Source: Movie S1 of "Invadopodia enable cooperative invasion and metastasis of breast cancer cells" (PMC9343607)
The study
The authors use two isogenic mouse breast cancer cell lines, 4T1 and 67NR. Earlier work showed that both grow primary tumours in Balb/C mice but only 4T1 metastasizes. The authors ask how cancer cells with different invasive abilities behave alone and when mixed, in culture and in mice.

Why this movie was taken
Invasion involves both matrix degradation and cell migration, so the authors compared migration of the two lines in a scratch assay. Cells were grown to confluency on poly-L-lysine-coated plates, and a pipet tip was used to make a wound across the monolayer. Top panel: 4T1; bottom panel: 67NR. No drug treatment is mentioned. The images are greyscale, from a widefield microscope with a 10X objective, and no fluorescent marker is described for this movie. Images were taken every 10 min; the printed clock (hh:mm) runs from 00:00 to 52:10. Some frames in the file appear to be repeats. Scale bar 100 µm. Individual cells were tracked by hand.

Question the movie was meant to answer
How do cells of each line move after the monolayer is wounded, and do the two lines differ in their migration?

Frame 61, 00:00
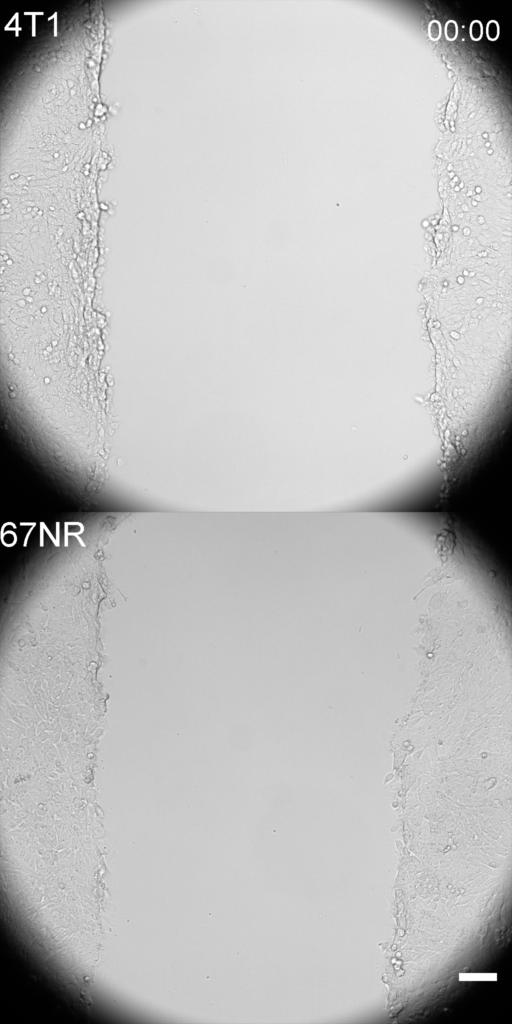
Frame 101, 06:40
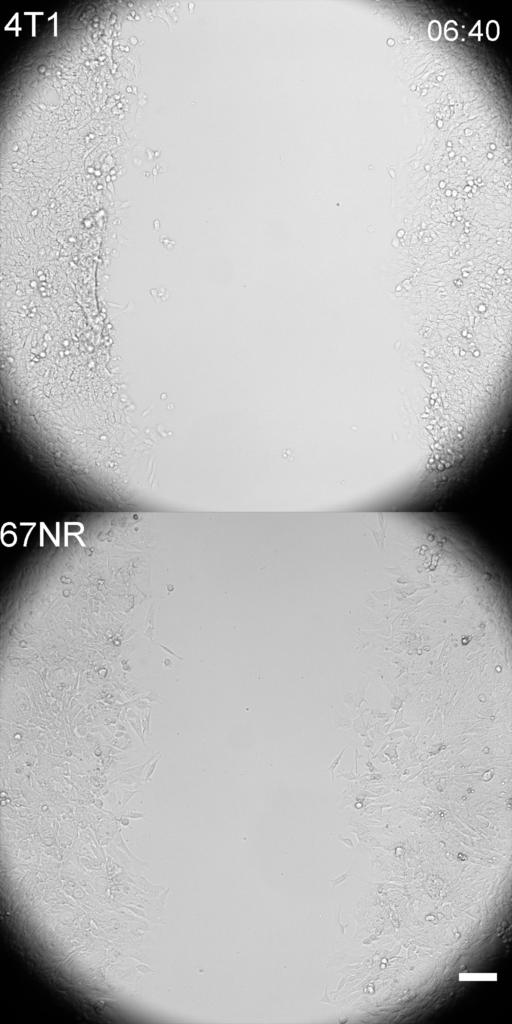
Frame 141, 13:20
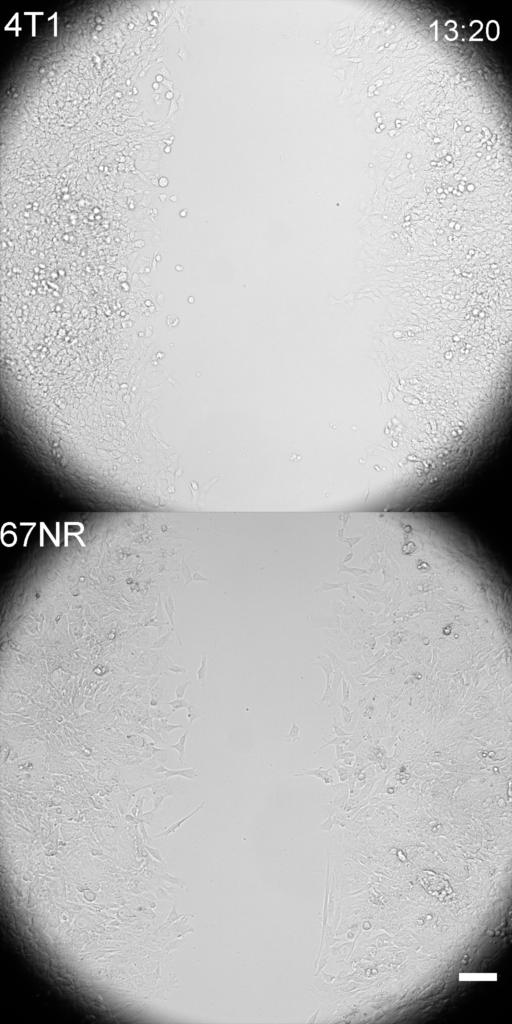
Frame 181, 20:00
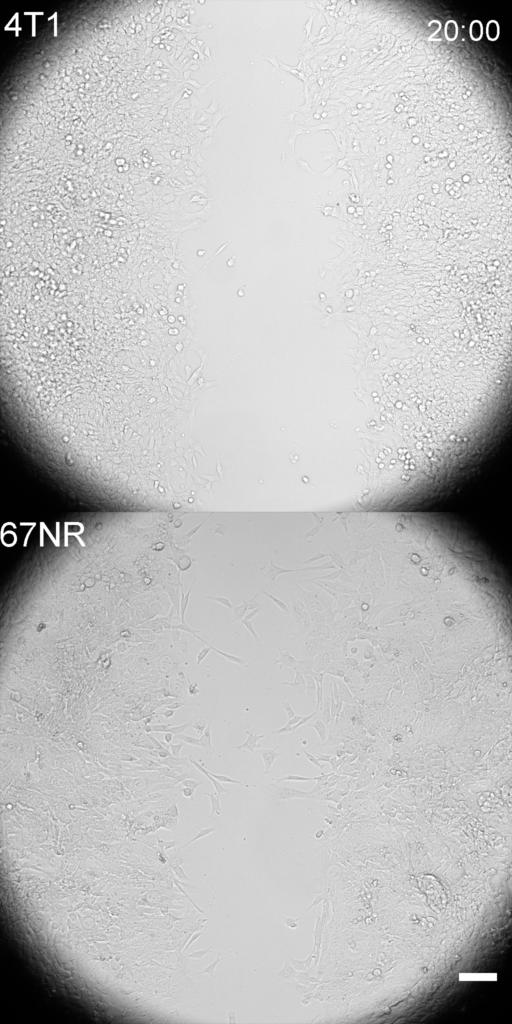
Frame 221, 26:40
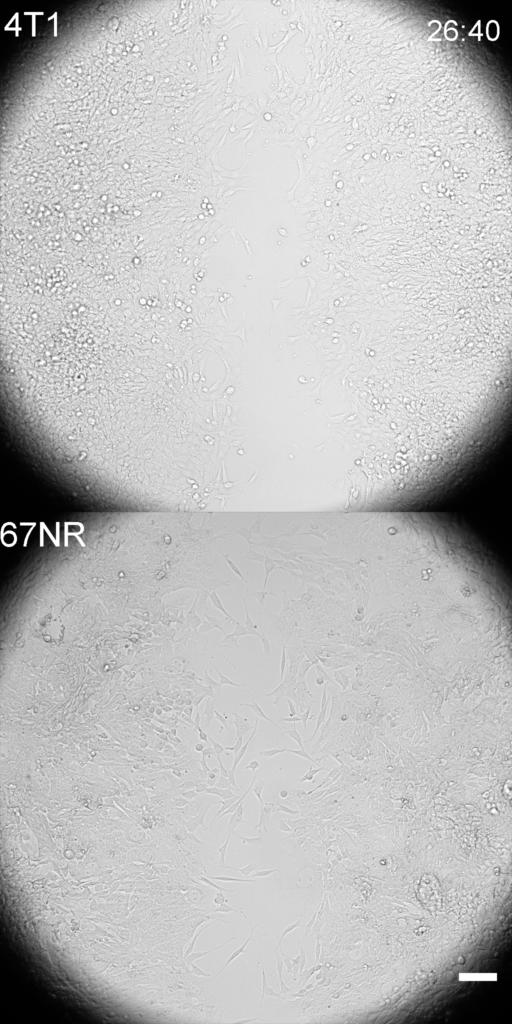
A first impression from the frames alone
The non-metastatic line is fully motile and leads early; the order reverses because of direction, not speed. 67NR spindle cells enter bare substrate within hours and leave singly, while 4T1 stays behind a ridged edge and catches up in coverage only near 32 h. Earlier notes estimate similar local speeds but a much smaller share of 67NR movement directed into the wound. Inference: failure to metastasize is unlikely to come from a lack of 2D motility, so matrix degradation, survival or cohesion may be what separates the lines. The starting gaps were unequal and 4T1's edge was rolled, so early lead and single-cell speed must be kept apart.

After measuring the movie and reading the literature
Non-metastatic cells move well and start sooner
In one filmed pair of scratch wounds the non-metastatic 67NR cells entered the gap sooner and their front cells moved about twice as fast for the first six hours, after which the metastatic 4T1 cells caught up; the paper already reports that 67NR cells are faster but less persistent.

A line that cannot metastasize need not be immobile. This movie shows that for one wound field per line, and the tests that would give the cause (replicates, insert-made wounds, a division block, matrix assays) cannot be run on it.

67NR spindle cells lie on bare plastic beyond the edge by about three hours. 4T1 keeps a dark, apparently rolled ridge for about seven hours, although a few isolated 4T1 cells, some apparently settled from above, also sit in the gap.

Because the gaps differ (about 850 and 790 µm), I measured advance in micrometres. Both 67NR margins are ahead of both 4T1 margins at six of six times from 2 to 16 h: 83 and 61 against 33 and 32 µm at 4 h, for example. The lead is gained in the first hours. Distances are level by 20-24 h and bare fraction crosses near 28 h, not 32 h. The catch-up is less secure than the lead: a strict threshold does not reproduce it, and flat 67NR cells are faint, although some true holes remain late.

The first reader attributed the change of order to direction rather than speed. For the early phase that is wrong. At 0-6 h, 91 tracks of 67NR front cells have a median of 0.27 µm/min against 0.14 for 72 of 4T1, with equal straightness. Later the speeds draw level as 4T1 rises to 0.30. At 7-15 h 67NR puts a smaller share of its path into the wound (0.36 against 0.62; 98 and 57 tracks), but this is the only significant directional bin of three and appears only after static objects are removed; before that, related measures gave p 0.13 and 0.24. Net/path never differed significantly. The case for lower 67NR persistence therefore rests on the authors' hand tracks (Fig. 1l), not mine.

A loose mesenchymal line dispersing against a cohesive hybrid sheet is a plausible cause, but untested. Edge damage probably adds to the 4T1 delay, though the less ridged right margin is just as late. Growth may help 4T1 fill the gap. Nothing here tests metastasis.

The main message is in the source paper: 67NR is faster and less persistent, and degradation by invadopodia is offered as a separating feature. A near parallel is 4T1 with E-cadherin knockdown, faster across an insert gap yet less metastatic. An endpoint assay ranks 4T1 above 67NR. What is left as new is the time course, unplotted in what I read, from a single pair of fields.

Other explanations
1. Scratch-edge damage: the rolled 4T1 edge must loosen first, giving a lag of about 3 h. For: ridge visible to about 7 h, speed then rises. Against: the right margin, which looks less ridged by eye, is equally late (32 v 33 µm at 4 h) and nearly as slow (0.17 v 0.13 µm/min). Both margins were scratched, so it is not a control. 45-50% as a contributor.
2. Detection contrast: fainter 67NR cells cannot create the early 67NR lead but can exaggerate its late gaps. About 50% for part of the late difference and for part of the crossover.
3. Proliferation: 4T1 grows faster in the spheroid assay and no division block is mentioned here. About 40% as a contributor to 4T1 filling; untested.
4. Unequal gaps: they affect closure time and late coverage (67NR has less than 400 µm per side to travel), rejected for the early lead because absolute advance differs.
5. Tracker bias: match quality differs between lines (0.86 v 0.78 at 0-6 h) and the tracker favours ridge and rounded cells in 4T1. It could inflate the twofold speed ratio, but front advance, an independent measure, agrees. About 30% for part of the ratio.
6. Field-to-field chance: about 15% that the early front lead would not repeat; lower for the speed order, which the authors' own tracks show.

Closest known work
Nearest: PMC9343607 (source, opened), same cells and movie: 67NR faster, 4T1 more persistent. Left as new: only the time course (early lead, lag, levelling), from one field per line.
PMC5862898 (opened at passages): in an insert-made gap, E-cadherin-knockdown 4T1 initially migrate considerably faster than control 4T1, yet infiltrate fibroblasts more slowly and form fewer lung metastases. Same principle (faster 2D movement, less invasion); differs in using knockdown within one line, on fibronectin.
PMC6801560 (opened at passages): opposite order, 4T1 five-fold higher basal migration than 67NR at 24 h; an endpoint measure with FBS as chemoattractant in the positive control, not front tracking.
PMC4348562 (opened at passages): cites earlier work that metastatic 4T1 variants show higher chemotactic migration and invasion than 67NR.
PMC2749331 (opened at passages): miR-200 enhances passage through a basement membrane in the same series; no 67NR wound in the passages read.
PMC2374951 (opened at passages): Transwell migration in 4T1 and 67NR with altered GM3 synthase.
PMC11391819 (opened; no wound assay found by my search): 4T1 is hybrid E/M.
PMC8064576 (opened, abstract passage only): scratch and barrier removal in endothelium.
PMC3167843 (search abstract only, not opened): separates free space from cell damage.

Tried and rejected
Unequal gap as cause of the early lead: rejected. Repeated frames: only the title card. Strict 99.9th-percentile threshold: rejected as a front detector, but it does not reproduce the catch-up. Static dust counted as tracks: seen in overlay and removed; the speed result does not depend on this, the directional result at 7-15 h does. Net/path over 2 h did not reproduce the authors' large persistence gap (p 0.86, 0.11, 0.21). After 7 h my tracks do not show 67NR significantly faster, and at 16-26 h the order is nominally reversed (0.25 v 0.30, p 0.08), unlike the time-averaged Fig. 1k. My tracks under-read motion: speeds are below Fig. 1k and forward rates (3-9 µm/h) below the front advance (11-15 µm/h), so only ordering is used. Ridge as sole cause: not supported by the right margin, not excluded.

